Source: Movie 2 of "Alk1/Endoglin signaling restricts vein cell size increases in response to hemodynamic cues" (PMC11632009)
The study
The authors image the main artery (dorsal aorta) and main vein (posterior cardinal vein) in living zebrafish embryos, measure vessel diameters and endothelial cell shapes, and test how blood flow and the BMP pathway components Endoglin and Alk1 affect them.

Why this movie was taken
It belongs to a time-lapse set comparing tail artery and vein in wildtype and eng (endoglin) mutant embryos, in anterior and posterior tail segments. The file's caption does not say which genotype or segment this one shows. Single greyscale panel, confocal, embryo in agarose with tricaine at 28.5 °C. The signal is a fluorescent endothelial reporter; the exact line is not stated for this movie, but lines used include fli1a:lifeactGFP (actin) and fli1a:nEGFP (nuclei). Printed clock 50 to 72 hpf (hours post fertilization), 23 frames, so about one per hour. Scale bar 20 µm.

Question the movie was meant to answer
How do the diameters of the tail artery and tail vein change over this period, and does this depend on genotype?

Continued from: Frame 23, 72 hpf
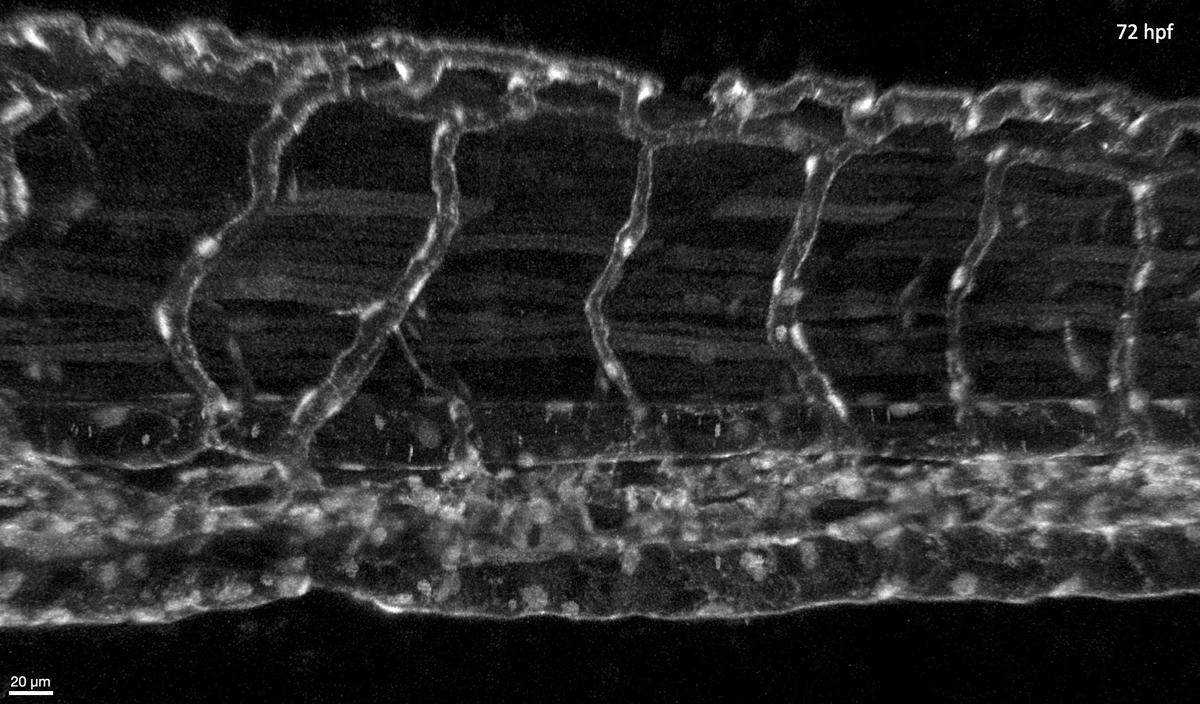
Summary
Blood in the tail passes from the caudal artery either up intersegmental vessels to the dorsal longitudinal vessel or into the caudal vein and plexus. At 50 hpf this circuit is already built. Over 22 hours its endothelial cells remodel the side connections while both trunks slowly widen. A forked intersegmental vessel partly prunes its tailward limb at 52–58 hpf, probably a venous connection, then keeps a thin strand to the stump through 72 hpf. Two vessels farther tailward, another fork loses its headward root completely at 59–63 hpf. The vessel between them loses sight of its broad limb to the plexus at 71–72 hpf and narrows. Cells at the myoseptum extend temporary headward processes. The plexus flattens and loses many gaps, and by 67–72 hpf the ventral channel has a more continuous roof. Streaked objects, probably fast blood cells, are few in the artery at 56–58 hpf, clearer from 59 hpf and more numerous from about 64 hpf; drawn-out cells in the ventral channel suggest passage there too.

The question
In this embryo both vessels widen. The artery goes from about 18 to 22 µm in its middle and tailward parts and from about 21 to 28 µm headward, mostly between 58 and 68 hpf. The ventral venous channel stays near 23 µm until 58 hpf, then grows to about 30 µm by 70–72 hpf. Its blurred early roof makes the starting value less certain, and a changing optical depth could contribute, but the rise continues after the roof is clear.

Genotype is not stated here. In the trunk aorta of other zebrafish work, diameter falls between 48 and 72 hpf in wildtype and rises without Endoglin (PMC11392406). In two companion movies of this set the artery narrows, from about 20 to 13–14 µm and from about 14–17 to 9–12 µm; in a third it widens in places or holds. This embryo therefore behaves like published Endoglin-deficient ones, but that is an inference from one animal, and the companions' genotypes are not stated either.

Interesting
1. Neighbouring intersegmental vessels change calibre in opposite directions. The third headward vessel narrows from about 13 µm at 60 hpf to 8 µm at 72 hpf as its basal limb fades; the fourth widens from about 8.5 to 11–12 µm after losing its headward root; the forked one stays near 11 µm. Flow may be redistributing as roots are lost. I am fairly sure of the widths and unsure of the cause. Measure blood-cell speed and direction in the same vessels, with and without heartbeat.

2. One fork resolves within about four hours, while the forked vessel's pruning stalls and leaves a strand for over ten hours. In another zebrafish vessel, completing pruning depends on a flow difference between the branches (PMC3795766), so the stalled fork may lack one. The contrast is clear; the mechanism is a guess. Combine a nuclear and a junction marker with microangiography, and follow the vessel beyond 72 hpf.

3. Processes at the myoseptum repeatedly extend headward and retract, and the forked vessel does so again by 72 hpf. A local guidance cue may attract sprouts that fail to stabilise. I am fairly sure of the pattern, but cell identity is unknown. Image with a lymphatic reporter and perturb Vegfc or Cxcl12 signalling.

